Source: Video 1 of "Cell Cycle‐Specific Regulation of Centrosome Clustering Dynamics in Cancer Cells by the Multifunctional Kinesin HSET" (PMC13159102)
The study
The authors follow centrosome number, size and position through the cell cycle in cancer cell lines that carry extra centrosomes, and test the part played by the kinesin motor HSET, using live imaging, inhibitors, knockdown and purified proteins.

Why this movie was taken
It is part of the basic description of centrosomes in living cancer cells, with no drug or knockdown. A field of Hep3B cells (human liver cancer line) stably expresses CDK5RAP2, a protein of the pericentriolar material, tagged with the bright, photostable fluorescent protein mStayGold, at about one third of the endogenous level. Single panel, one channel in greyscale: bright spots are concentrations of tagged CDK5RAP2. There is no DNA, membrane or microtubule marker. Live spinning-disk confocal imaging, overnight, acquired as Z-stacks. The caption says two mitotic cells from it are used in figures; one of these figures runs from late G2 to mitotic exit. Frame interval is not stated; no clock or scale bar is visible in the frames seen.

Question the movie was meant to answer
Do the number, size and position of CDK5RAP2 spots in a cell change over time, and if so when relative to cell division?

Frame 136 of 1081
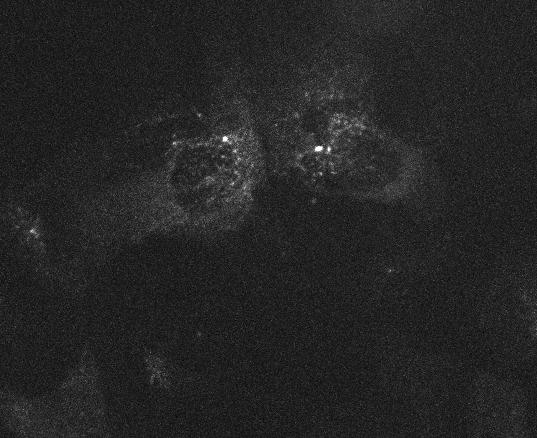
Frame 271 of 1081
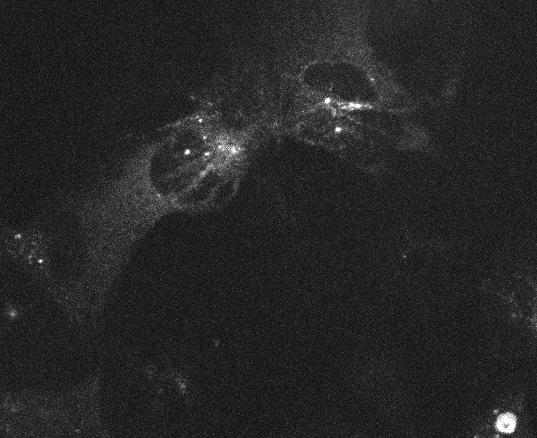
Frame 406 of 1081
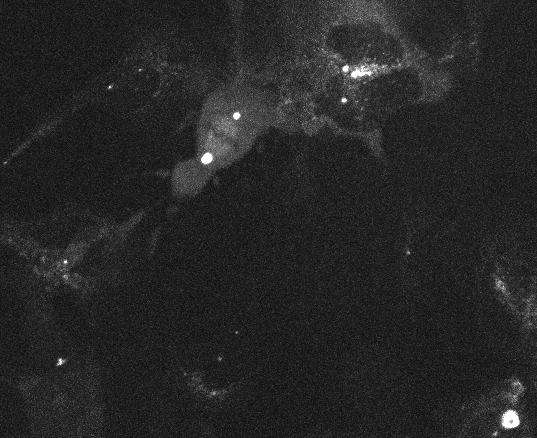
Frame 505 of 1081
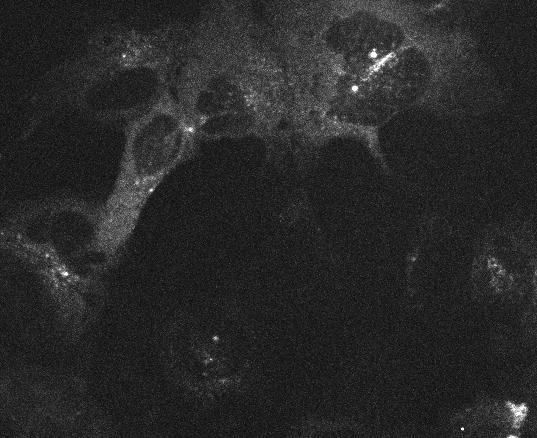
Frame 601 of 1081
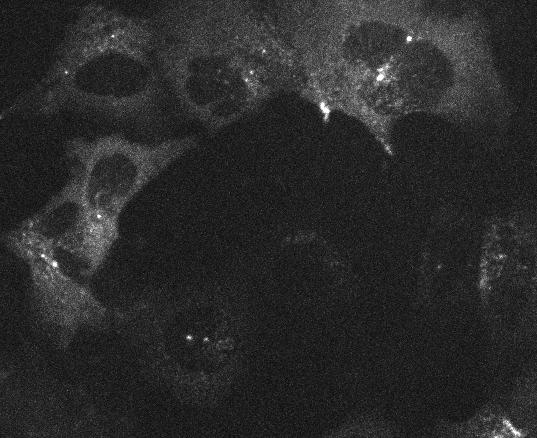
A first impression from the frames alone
One pole matures before envelope breakdown; the opposite pole, from two small foci, matures only afterwards. Seen: one focus over the nucleus grows strongly while the nucleus still excludes CDK5RAP2. Two small foci stay small until the dark nucleus is lost (about 337-343), then become one pole by about 361. The finished spindle has clearly unequal poles. Known: the two centrosomes normally mature fairly together before breakdown. Inference: the centrosomes may compete for limited scaffold protein, one may hold more or older centrioles, or the small pole may be built by post-breakdown clustering. The right-hand cell also matures out of step but equalises, so the asymmetry may be variable in cells with extra centrosomes.

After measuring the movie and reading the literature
Uneven spindle poles, one formed by late fusion
In one of four filmed divisions, one centrosome spot in a liver-cancer cell swelled for about an hour before the nucleus opened, while the smaller pole formed only afterwards, mostly by two small spots merging rather than by clear growth of either.

No centriole marker, unsaturated stack or set of aligned cells was available, so cause is untested. The pattern occurs in 1 of 4 divisions examined, two of them in HeLa cells overexpressing the protein.

A spindle normally has two similar centrosomes that gather scaffold protein before the nuclear envelope breaks down. The first reader saw one pole of a Hep3B cell mature early and the other, from two small foci, only afterwards. The early pole and the two foci are real; late maturation is not established.

The envelope opens between frames 339 and 341. By then one focus had risen from 2,139 to at least 31,018 units. Focus B kept its brightness through breakdown. Focus A brightened at about 327-337, before breakdown, or came into focus. Neither clearly brightened afterwards while separate. They approached each other and were one spot by 365. Their total, 5,200-5,500, is close to the merged pole in the same small aperture, 5,900. Against simple addition, the merged pole reaches 7,184 in a 5.7 px aperture and has more area and more saturated pixels than the pair. Fusion is therefore the main visible event, but added growth of tens of per cent or more is possible.

The finished poles differ about twofold in signal and area over 22 frames. This is less than the nearly fivefold difference just before breakdown, because the large focus loses over a third of its signal.

Other divisions differ. In the right-hand cell one focus led by 1.4-4.3 fold, but the ratio was 0.9-1.3 around and after breakdown near 757; it rose to 1.6 later as one pole left view. The two HeLa divisions had ratios mostly 0.9-1.35 after separation, though one reached 1.7 earlier. Limited depth is a real concern in this movie.

My explanation, about 60%, is uneven sharing of centrosomal units followed by clustering. Age-dependent PLK1 recruitment gives about 13% for CDK5RAP2 in RPE1. Loss of a centriole did not unbalance pericentrin in HeLa. Competition is weakly disfavoured: the small pole gained little as the large one shrank, within the limits of saturation.

The source paper shows this exact cell in Figure 1I and marks the fusion as mitotic clustering. In what I read it does not compare the poles; the image of Fig S2D could not be opened. What remains new is a per-pole measurement of one published cell, a modest example of known behaviour.

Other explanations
Rivals overlap, so the figures need not sum to 100%.
1. Late growth of the small pole, as the first reader proposed. For: merged-pole area, larger-aperture signal and saturation exceed the sum of A and B. Against: A and B do not clearly rise after breakdown while separate. As main cause about 20%; as a minor addition to fusion quite possible.
2. Different maturation competence (centriole age, PLK1 share). For: the large focus gains more than tenfold while B stays flat. Against: in RPE1 1:1 cells age gives only about 13% CDK5RAP2 asymmetry. As sole cause about 10%.
3. Second centrosome split early into two centrioles. For: two similar foci form one pole. Against: 2:1 HeLa cells have symmetric pericentrin and gamma-tubulin. About 15%; compatible with the best explanation.
4. Competition for limited scaffold. Against: the large pole loses about 10,000 units (27,932 to 17,940) with at most a small gain at the other pole in 6 px apertures (6,154 to 6,800), though saturation weakens this. About 10%; untested.
5. Depth artefact. For: A appears abruptly, and the right-hand cell loses sight of one pole at about 853-883. Against: A and B are mostly sharp (fitted width about 1.1-1.8 px, though several fits to B failed), and the inequality lasts over 40 frames. About 10%.
6. A or B is acentriolar material. Not excluded; the paper reports CDK5RAP2 foci without centrin.

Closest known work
PMC13159102 (source, opened): same cell and same fusion shown; poles not compared in what I read.
PMC11252449 (opened; nearest on asymmetry): pericentrin, gamma-tubulin and CDK5RAP2 are enriched on the older centrosome through cenexin-bound PLK1; pericentrin asymmetry is already present in G2. Same: unequal poles with early onset. Differs: about 13% for CDK5RAP2, in RPE1 1:1 cells, with age markers.
PMC4536468 (opened): 2:1 HeLa poles keep symmetric pericentrin and gamma-tubulin; differs in known centriole counts.
PMC8349556 (opened): small pericentrin granules near centrosomes in late G2/early mitosis, incorporated into mitotic centrosomes (RPE1). Similar idea of growth by fusion; different protein and smaller granules.
PMC12148038 (opened in part): CEP215 more dynamic in mitosis; no pole timing found in passages read.
PMC7250578 (not opened, abstract only): asymmetric centrosome clustering in tetraploid cells; likely the closest precedent for unequal sharing between poles.
PMC4802056 (not opened, abstract only): CEP215-HSET clustering.
Left as new: only the per-pole measurement of one published cell.

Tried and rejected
Saturation-masked Gaussian fits: unstable for B in several frames and at the width limit for large spots, so not used for totals. 6 px aperture: A higher and B lower after breakdown, both within about one SD. Display drift: frame mean and percentiles flat from 221 to 425. Daughters after division: poles disperse, so later counts could not give centriole number. First union-aperture run stopped on a missing frame, after giving A+B at 333-355 as 4,120-6,601 with no upward step at breakdown; completed separately in a check. Third other movie (tracked view) not measured.

